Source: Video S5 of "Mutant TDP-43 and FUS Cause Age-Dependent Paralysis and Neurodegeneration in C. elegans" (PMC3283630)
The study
The authors make transgenic worms that express full-length, untagged human TDP-43 or FUS, wild type or with an ALS-linked mutation, in the 26 GABAergic motor neurons (unc-47 promoter), and examine movement, lifespan and the motor neurons.

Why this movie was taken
It belongs to a liquid culture motility assay. Age-synchronized young adults are placed in 96-well plates (20 µl, 20-30 worms per well, 20°C, on a shaker) and their motility is scored every 2 hours; videos are supplied for time 0 and 6 hours. This one shows worms with wild-type human TDP-43 at time 0. It is a single greyscale stereomicroscope view of part of a well, with no fluorescent marker. The methods give 300 frames per second, but no clock is printed and the real duration of this 299-frame file is uncertain. No scale bar.

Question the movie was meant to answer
How do worms expressing wild-type human TDP-43 move at the start of liquid culture, and do individuals differ?

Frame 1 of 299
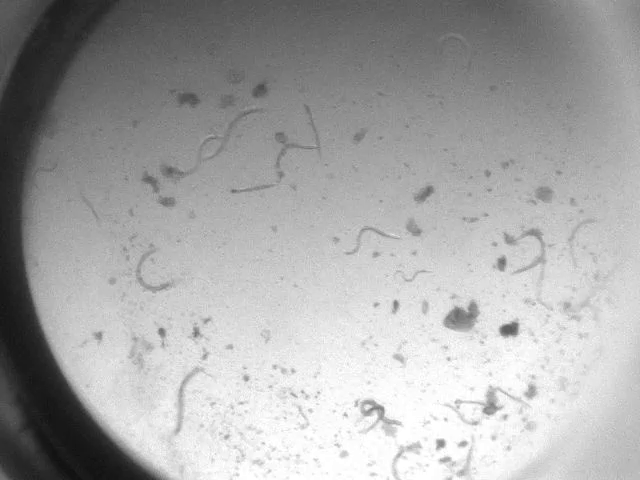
These are young adult worms carrying untagged wild-type human TDP-43, an RNA-binding protein, in their 26 GABAergic neurons. Nineteen of these, the DD and VD motor neurons, supply the body wall muscle. In normal worms, cholinergic motor neurons contract muscle on one side and also excite the DD/VD cells, which release GABA to relax the opposite side. Alternating this dorsally and ventrally makes a worm in liquid thrash through C-shaped bends, roughly twice a second. Worms that cannot transmit GABA still alternate, but they swim at lower frequency and with shallower bends; inhibition is needed to make the alternation fast (PMC7986531). The assay therefore asks whether TDP-43 in these inhibitory cells already compromises swimming at time 0, and whether all animals are affected equally.

The worms hold varied postures: some form the open C of a swimming bend, several are S-shaped, others are nearly straight, and some overlap in tangles near clumps that are probably food or debris. The body wall can clearly hold deep curvature in many animals, so none of this looks like general flaccidity. One frame cannot separate a worm caught mid-stroke from one that is stuck; faint worms may simply lie out of focus. A few thin, small animals may be larvae, which would need separate consideration from the adults. Whether each bend reverses, and how fast, will be the test.

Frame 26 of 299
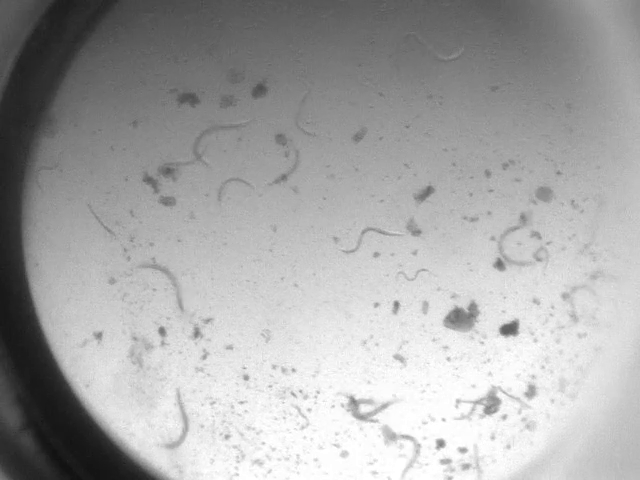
Most of these TDP-43 worms are thrashing, so their motor circuit can still switch contraction between dorsal and ventral muscle. The adult beside the debris at the right bends into a C, straightens, bends into the opposite C, then repeats the cycle, taking about 16 frames. Both free adults on the left also reverse their bends. At a normal swimming rate of roughly two cycles per second, this implies about 30 frames per second; 300 would mean implausibly fast thrashing.

One central adult differs: it makes no stroke, but it is not still. Its S-shaped bends creep back along the body, away from the free end, by about a twentieth of its length, while nearby debris hardly moves. The small worm below it also changes slowly, drooping at the end that was straight. Both muscles therefore seem active, but far more slowly than in their neighbours. Impaired GABA signalling, perhaps from TDP-43 toxicity, is one possible cause; a resting or crawling-like state, injury or contact with the well floor could look the same. In the lower tangles, some worms keep bending while snagged.

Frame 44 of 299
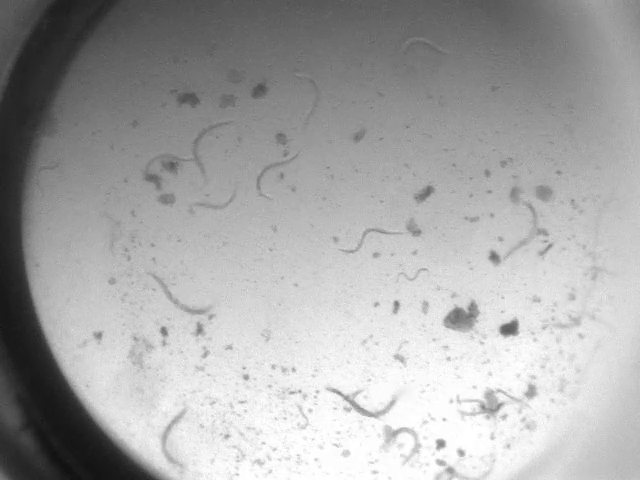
Dorsoventral alternation continues in the swimming TDP-43 worms, showing that their circuits can sustain a rhythm. The adult beside the debris at the right bends one way, reverses, returns by about frame 39 and has nearly reversed again by frame 44, so its cycle is now about 14 frames. The lower-left adult is a little faster, near 12, while the adult above it takes about 15. Alternation alone does not prove that inhibition works, because worms without GABA also alternate, only slowly (PMC7986531). Speed is the better clue: if playback is near 30 frames per second these worms beat about twice a second, so inhibition is probably adequate, although GABA release is not measured.

The central adult completes no stroke while its neighbours complete at least one, but the bend at its free end is now unrolling. The small worm below likewise droops further at one end. This slow, continued change of posture argues against death and fits weak or slow muscle drive. In the lower-middle tangle, bodies loop, lie alongside each other and then spread, showing active movement despite contact; the debris-bound cluster beside it moves but stays anchored.

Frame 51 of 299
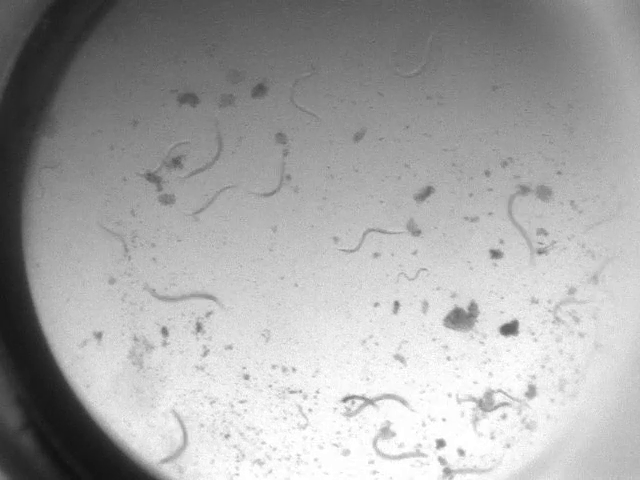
Across the well, these TDP-43 worms make roughly half a swimming stroke, so dorsoventral alternation is common in this group rather than confined to a few good swimmers. At least six adults reverse a clear C-bend, including the lower-left adult, the one beside the debris at the right, and several in the upper group. A half stroke in about seven frames fits the earlier 12-15 frame cycle, though frames 45 and 46 look identical, so frame counts give only rough timing.

The left adult shows how its bend reverses: it deepens its C, then one end turns the opposite way while the old bend persists behind it. In normal forward swimming, bends start at the head and travel tailward, so that leading end is probably the head.

In the lower tangle, the darker worm curls its free end into a hook by frames 47-51 despite contact. The central adult and the small worm barely change in so few frames, as expected from their slow creep; they remain exceptions of unknown cause.

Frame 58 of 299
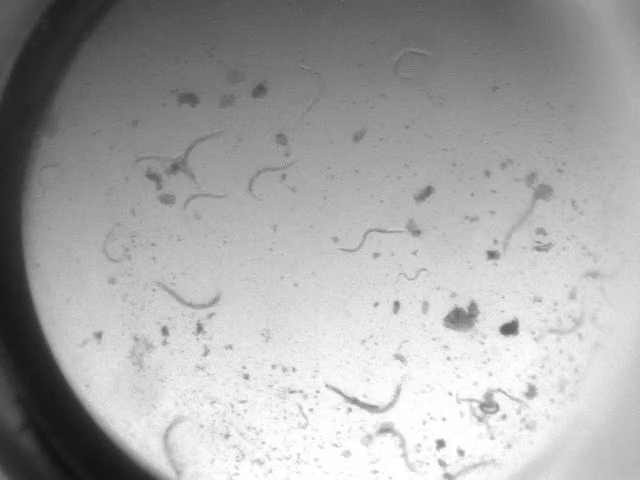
Most of these TDP-43 worms complete roughly another half stroke, and their rhythm comes from their own motor circuits rather than from moving fluid: they bend in different directions at the same moment, while loose debris stays put. The left adult deepens its arch until about frame 54, its leading end turns the other way while the old bend persists behind, and by frame 58 it holds the opposite C. The same end led the previous reversal, supporting the idea that it is the head and that bends travel tailward.

In the lower-middle tangle, two crossed bodies swing into near-parallel alignment as the darker one unhooks and straightens. This is probably mechanical, since closely packed swimming worms can fall into step by pushing on each other.

The central adult makes no stroke, with one end beside a clump. Debris contact alone is a weak explanation, because the right-hand adult touching debris still curls deeply and then straightens. Its free end has slowly lost the bend it had at the start, and the small worm's outline also shifts only slowly.

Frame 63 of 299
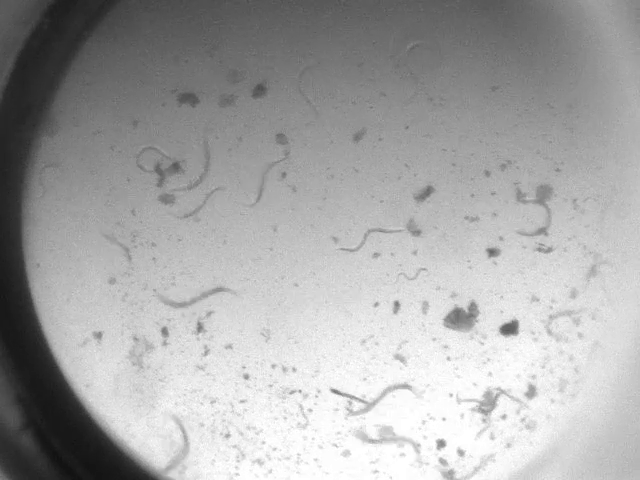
Several TDP-43 worms are caught partway between opposite bends, which shows that their muscle reverses in sequence along the body. The left adult deepens its new C until about frame 60, then its right end turns the opposite way. By frame 63 it is sigmoid, with the old bend surviving only behind the new one. In normal worms motor neurons excite one side while DD/VD neurons relax the other; bends can still pass along worms without GABA, so this sequence by itself does not measure inhibition. The lower-left adult meanwhile completes a C reversal, and the right-hand debris-bound adult curls into a deep C.

In the lower-middle tangle, one worm peels away in an S-bend, while the darker body stays nearly straight and moves little. Because that dark worm had hooked its free end at frames 47-52, it is a live worm that is pausing or hindered, not a fibre.

The central adult makes no stroke, but its free end is beginning to bend opposite to the way it started. Individual differences persist, as a difference in pace rather than simple movement against stillness.

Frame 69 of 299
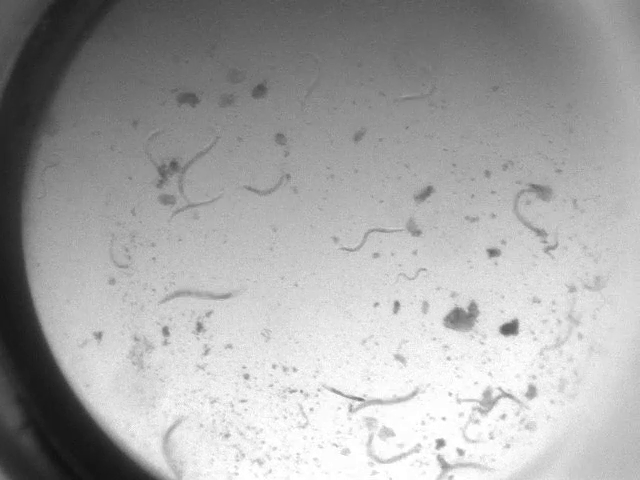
Most of these TDP-43 worms complete about another half stroke, and they reverse within similar times. The right-hand adult at the debris, the lower-left adult and at least one adult in the upper group reverse a C-bend within these six frames. The left adult turns its sigmoid into a full arch by about frame 67, then its right end lifts while the old bend lingers behind. The same end has led each reversal I described, which strengthens the case that it is the head.

In the lower-middle tangle, one adult arches and then flattens while the dark, straight worm crossing it only jostles slightly. Having bent earlier, this worm is probably pausing or pinned by its neighbour.

The central adult is bending, but extremely slowly: a new bend opposite to the first one has appeared at its free end, about where a swimming stroke would begin. The small worm's trailing droop also grows. Worms lacking GABA swim slowly rather than stopping, but their swimming is still far faster than this, so reduced inhibition alone is a weak explanation.

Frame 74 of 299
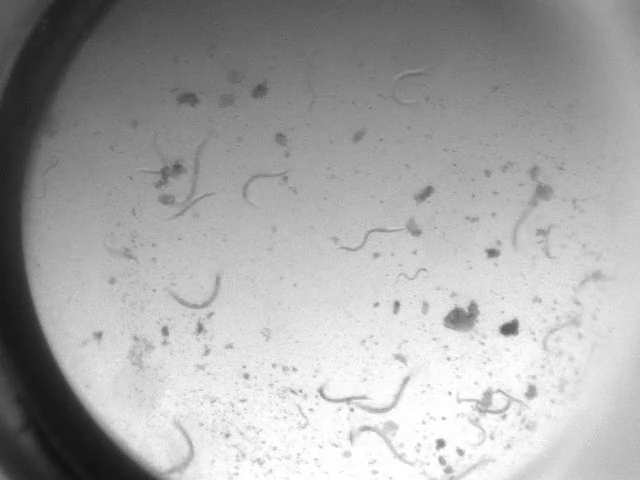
The dark worm in the lower-middle tangle resumes bending under its own power. It stays nearly straight through frame 71, then its free end, away from the contact, turns and by frame 74 forms a clear hook. A push from the neighbouring swimmer would be expected to act mainly at the crossing, so local muscle contraction is the better explanation. This worm had moved little since about frame 58, which suggests that stillness in this group can be a pause rather than paralysis.

Elsewhere the TDP-43 worms keep alternating. The left adult curls its right end first, and the bend spreads into a deep C by about frame 72, again consistent with a head-led stroke. The lower-left adult, one in the upper group and one below the tangle also reverse their bends, while the right-hand debris-bound adult uncurls.

The central adult and small worm make no stroke. Their postures change too slowly to see in five frames, although the central adult's new bend persists at its free end.

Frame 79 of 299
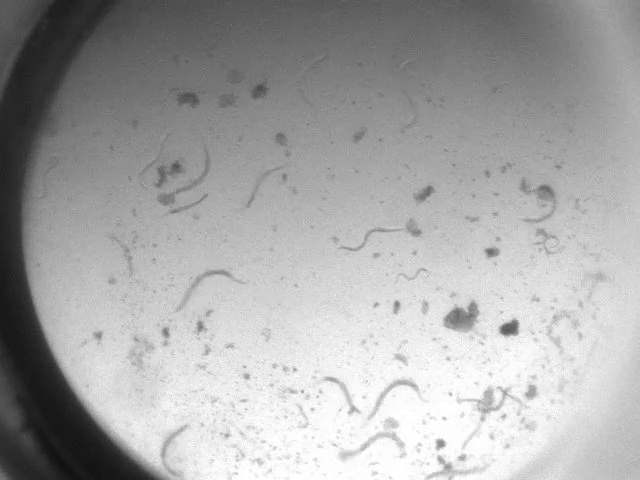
The dark worm in the lower-middle tangle now reverses its bend, confirming that its motor circuit can switch sides. Its hooked free end unfolds by about frame 77 and curves the opposite way by frame 79. It does this as its neighbour arches and the two bodies draw apart, so the neighbour is unlikely to be bending it. Its earlier near-stillness was therefore a pause or mechanical hindrance, not lasting paralysis.

The other TDP-43 swimmers keep the same rhythm. The left adult passes from a C through a sigmoid at frame 76 to an arch, again led by its right end, while the lower-left adult completes a C reversal. The right-hand debris-bound adult curls around its clump, and a smaller worm just below it closes into a loop, showing that some animals can bend very deeply.

The central adult and the small worm beneath it still show no swimming stroke. They continue only their slow bending, so their difference from the group is mainly one of pace, with its cause unresolved.

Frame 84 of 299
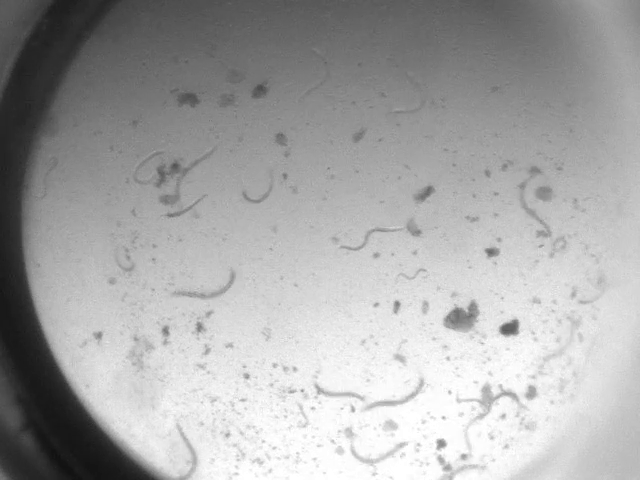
The dark worm in the lower-middle pair now swims at the same pace as its neighbours, which makes a lasting motor defect unlikely in this animal. Its free end hooks until about frame 81, then turns the other way, and by frame 84 that end curves up while the old bend survives only near the contact. Its neighbour swings from an arch to the opposite C over the same frames.

The TDP-43 group keeps its half-stroke rhythm. The left adult flattens its arch, becomes sigmoid around frame 82 and curls upward, led once more by its right end. The lower-left adult reverses, and the right-hand adult uncurls from its clump and bows the other way.

The small worm below that adult stays coiled as its neighbour reverses, so its loop outlasts one of its neighbour's strokes; prolonged contraction of one side or entanglement could hold it. The central adult makes no stroke, but the new bend at its free end has grown to cover about an eighth of its body, and the end of the small worm beneath it is curling.

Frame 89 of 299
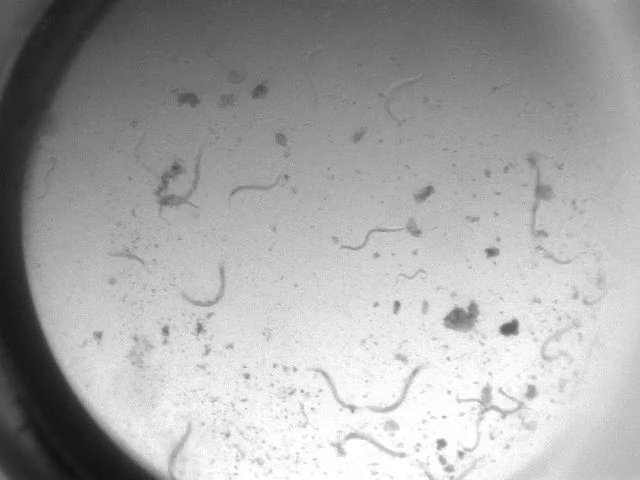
The small worm below the right-hand debris-bound adult releases its coil: it is a tight loop through about frame 85 and an open S beside the adult's end by frame 89. Its muscle was therefore not locked on one side, and lasting entanglement is unlikely. The loop was probably a deep, held bend, although the nearby adult may have helped pull it open.

Other TDP-43 worms continue to alternate. The lower-left adult and the one below the lower-middle pair reverse their bends. The dark worm in the pair deepens its C until about frame 87, then its free end tips outward, so the next stroke probably starts there. An upper-group adult turns its left end down first and becomes sigmoid while the old bend remains behind.

In the lower-right debris cluster, one body flips its curve while the straight arm beside it stays put, perhaps snagged or not a worm. The central adult and small worm beneath make no stroke, and neither does a faint worm near the left wall; all three have nevertheless changed shape slowly since the start.

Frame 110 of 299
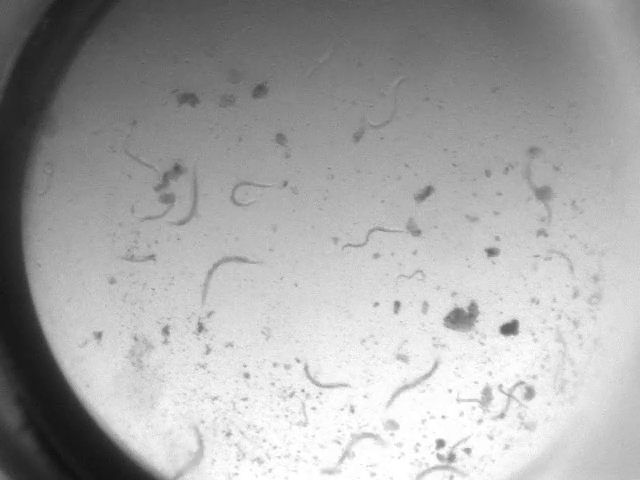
Two TDP-43 adults keep swimming at different rates once they separate, so each motor circuit sets its own pace. At frame 93 the lower-middle pair are apart and both arched. By frame 104 the left one has already returned to its arch, while its partner takes until about frame 107. Their cycles are therefore roughly 11 and 14 frames, and by frame 110 they are out of phase. The left adult repeats at about 15 frames, as does an adult above it whose one end stays beside debris. The pace is thus not the same in all animals; age, size or TDP-43 level could underlie the difference, but none is measured.

A small worm near the left coils around frames 96-99, then straightens by 103, another deep bend that is released.

The central adult still makes no full stroke in a cycle and a half of its neighbours, but its new bend keeps moving back from the free end while that end starts to turn down. The small worm beneath it curls one end into a clear hook, almost a loop, with no other worm touching it. Both are therefore alive and bending slowly.

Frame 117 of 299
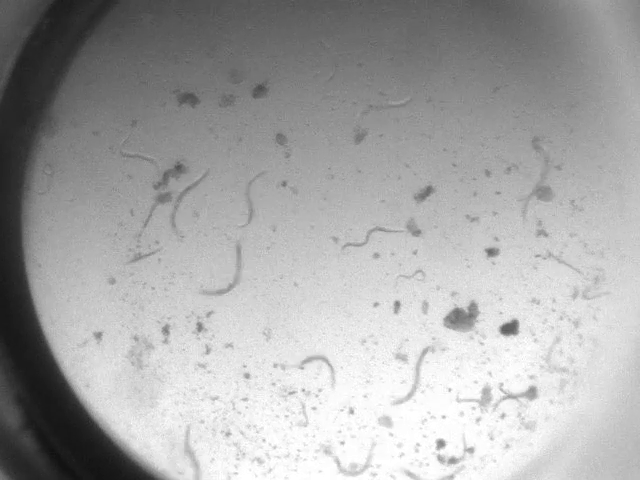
Bends pass along the body from one end in several TDP-43 adults, so muscle segments are being switched in sequence. The left adult straightens by frame 112, curls its upper right end by 113 and holds a deep C at 115-116. By 117 that end has straightened, with the bend surviving only farther back, as expected of a head-to-tail wave. In the lower-middle pair, the left worm hooks its upper end first. Its partner forms a C by 113, then turns its upper end the other way to become S-shaped. Such waves need not depend on GABA, since proprioceptive coupling between segments also helps carry them; it is their speed that suggests working inhibition.

An adult above the left one keeps a hairpin bend through 113, then opens into an S by 117. The small worm near the left folds into a loop around 112-113 and straightens again, about 14 frames after its last coil, so these loops may be exaggerated strokes.

The central adult carries the same kind of wave at a far slower pace, its new bend edging back from the free end. The hook of the small worm beneath it keeps closing toward a loop.

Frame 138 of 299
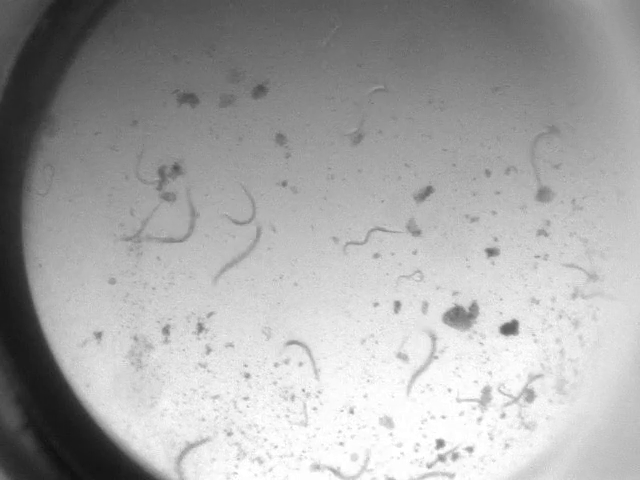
Different swimming rates in these TDP-43 worms are stable properties of the individuals, at least over several cycles. In the lower-middle pair, the left worm repeats its arch at about frames 116, 127 and 139, so it completes two cycles of 11-12 frames. Its partner, now well separated, repeats its postures only after about 14 frames (117 to 131, 127 to 141 for its deep C). Both make full reversals, so the slower one is not failing to switch sides; its circuit simply cycles more slowly. Age, size or TDP-43 level could contribute, but none is measured.

The left adult has quickened to about 12-13 frames per cycle and keeps that rhythm although its upper end meets or crosses the worm above at frames 127 and 135. Brief contact therefore does not reset its rhythm, which fits internally generated bending with sensory feedback.

The central adult makes no fast stroke, but its free end has turned down into a hook and the new bend now occupies about a quarter of its body. The small worm beneath it has closed one end into a loop. Nothing touches either animal, so this is probably their own slow muscle activity.

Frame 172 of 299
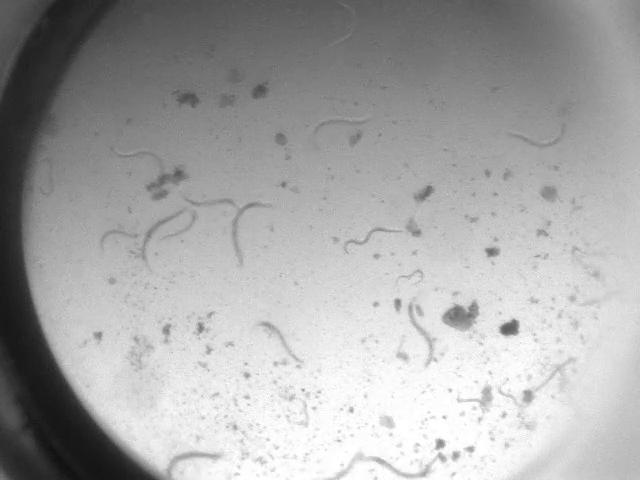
The difference in swimming rate between the two adults of the lower-middle pair persists, strengthening the view that each worm's circuit sets its own pace. The left worm arches at about frames 139, 151 and 163 and is near its next arch at 172, fitting cycles of 12, while its partner's deep C recurs at 141, 155 and 169, fitting cycles of 14. The left worm keeps beating as one end reaches a small clump, so this light contact does not stop it. Neither rhythm shows obvious fatigue, although the interval is too brief to test endurance.

The upper-right adult, whose end touched a round clump at 138, swims clear by 166 and leaves it behind, so that contact was temporary. Two left-group adults form an apparent ring at 166 but are separate bodies that keep bending; their contact is mechanical crowding, not one abnormal coil.

The central adult has now replaced the bend at its free end with the opposite one. It has taken about 170 frames over this half cycle, against six to eight in the swimmers, so its wave is more than twenty times slower. The small worm reopens its loop before any swimmer reaches it. Slow motor drive or a near-resting state explains both better than death.

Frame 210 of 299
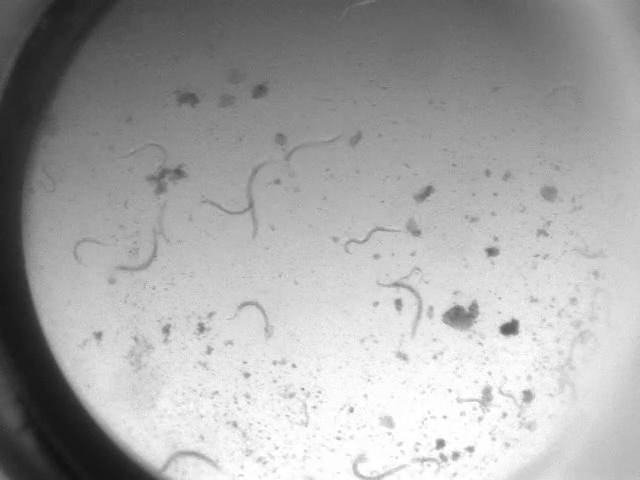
The slower adult of the lower-middle pair makes net progress, so its bends produce propulsion as well as posture changes. It advances past a small clump, and from about frame 201 its leading end crosses the small slow worm. That worm had already swung its looped end outward by frame 187, before contact, and it makes no stroke when crossed. Normal worms often respond to touch, but one light or merely overlapping contact is a poor test.

The pair's rates still differ slightly: the left worm arches at about 175, 186, 198 and 210, a 12-frame cycle, and its partner repeats its C at about 183, 197 and 210, nearer 13-14. The faster worm has stayed faster since the two separated, although the gap has narrowed.

At the lower-right debris, a straight adult extended from the clump at 172 has left by about 188, so it was probably a snagged worm that freed itself; a short straight body and a short curved one stay behind. The central adult's slow wave has stalled, and its hooked S now hardly changes.

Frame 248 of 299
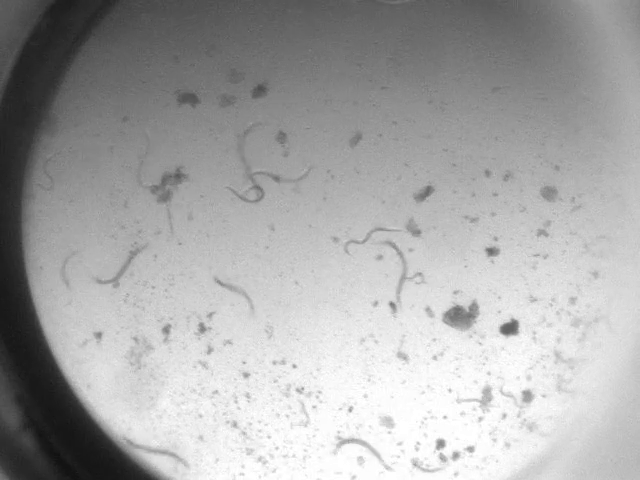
The swimming TDP-43 adults keep alternating their bends for about three more cycles, and the adult passing the small slow worm turns this into forward travel. It switches between a C and the opposite hook every 6-7 frames and gains ground, so that by frame 248 its leading end lies close to the central adult. Its stroke stays regular while it brushes past the small worm.

The small worm's loop shifts and turns slightly but stays closed, which fits passive jostling by the passing adult. It makes no stroke during repeated contact, so it seems little roused by touch, whatever the cause. The central adult's slow wave remains stalled, leaving it in a hooked S.

The other adult of the former lower-middle pair also moves away from the debris near its rear end. It keeps a steady beat, arching at about 210, 222, 234 and 246, still a 12-frame cycle, with the nearly straight mid-stroke postures in between. In the upper group, one adult curls deeply beneath its neighbours and closes into a tight ring by about 246, showing strong contraction despite crowding.

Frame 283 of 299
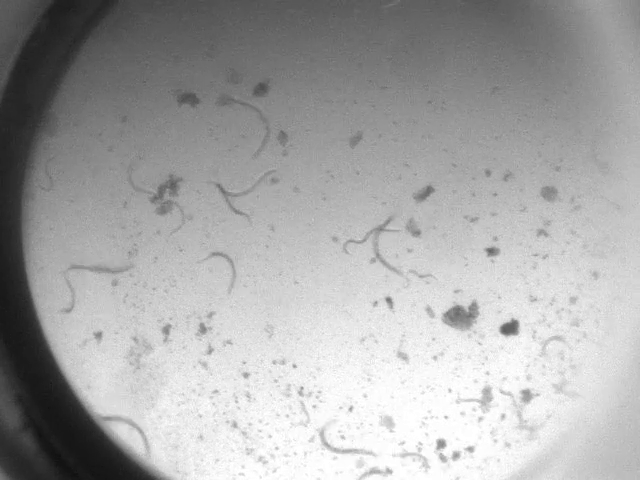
The tight coil in the upper group was a held bend that its muscles could release. That TDP-43 adult stays curled until about frame 265, roughly 20 frames in all and longer than a usual stroke, opens by 271, and is a C by 277. Crowding may have prolonged it. The adult above swims clear by 283.

The free adult, formerly of the lower-middle pair, keeps reversing deep bends. It arches at about 257, 270 and 283 with opposite Cs between, a cycle of 12-13 frames. The advancing adult has reached the same pace, so the two no longer differ clearly in rate.

The advancing adult now crosses the central adult, which shows no visible response and holds its hooked S. Because this animal had been bending slowly before, its present stillness is more likely rest or severe motor slowing than death. The small worm's loop opens into a shallow wave by about 273. The passing adult's rear end touches or nearly touches it, so passive pulling and a contraction of its own both remain possible; it had opened a loop unaided earlier.

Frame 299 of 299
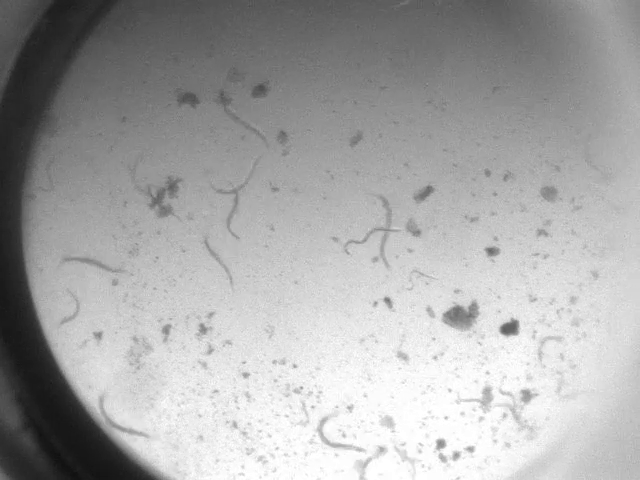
The TDP-43 swimmers keep their rhythm to the end of the clip, with no sign of fading. The free adult, formerly of the lower-middle pair, passes from an arch at 283 through a nearly straight posture at 286 to the opposite C at about 289. It arches again at 296 and is straightening again at 299, a 13-frame cycle.

The advancing adult beats fully across the central adult, which keeps its hooked S despite repeated contact. This animal had passed a slow bend along its body earlier, so death is unlikely; rest, injury or a severe slowing of motor output remain possible. The small worm straightens around 291-294, then hooks again by 299 as the adult's rear end moves clear; this could be its own weak contraction or elastic recoil.

At time 0, then, most animals alternate dorsoventral bends vigorously, with a few exceptions. Worms that fail to thrash also appear in the study's time-0 movies of N2 and unc-47p::GFP controls, so the slow animals here cannot be attributed to TDP-43. Subtle slowing of the swimmers also cannot be judged without a verified clock.

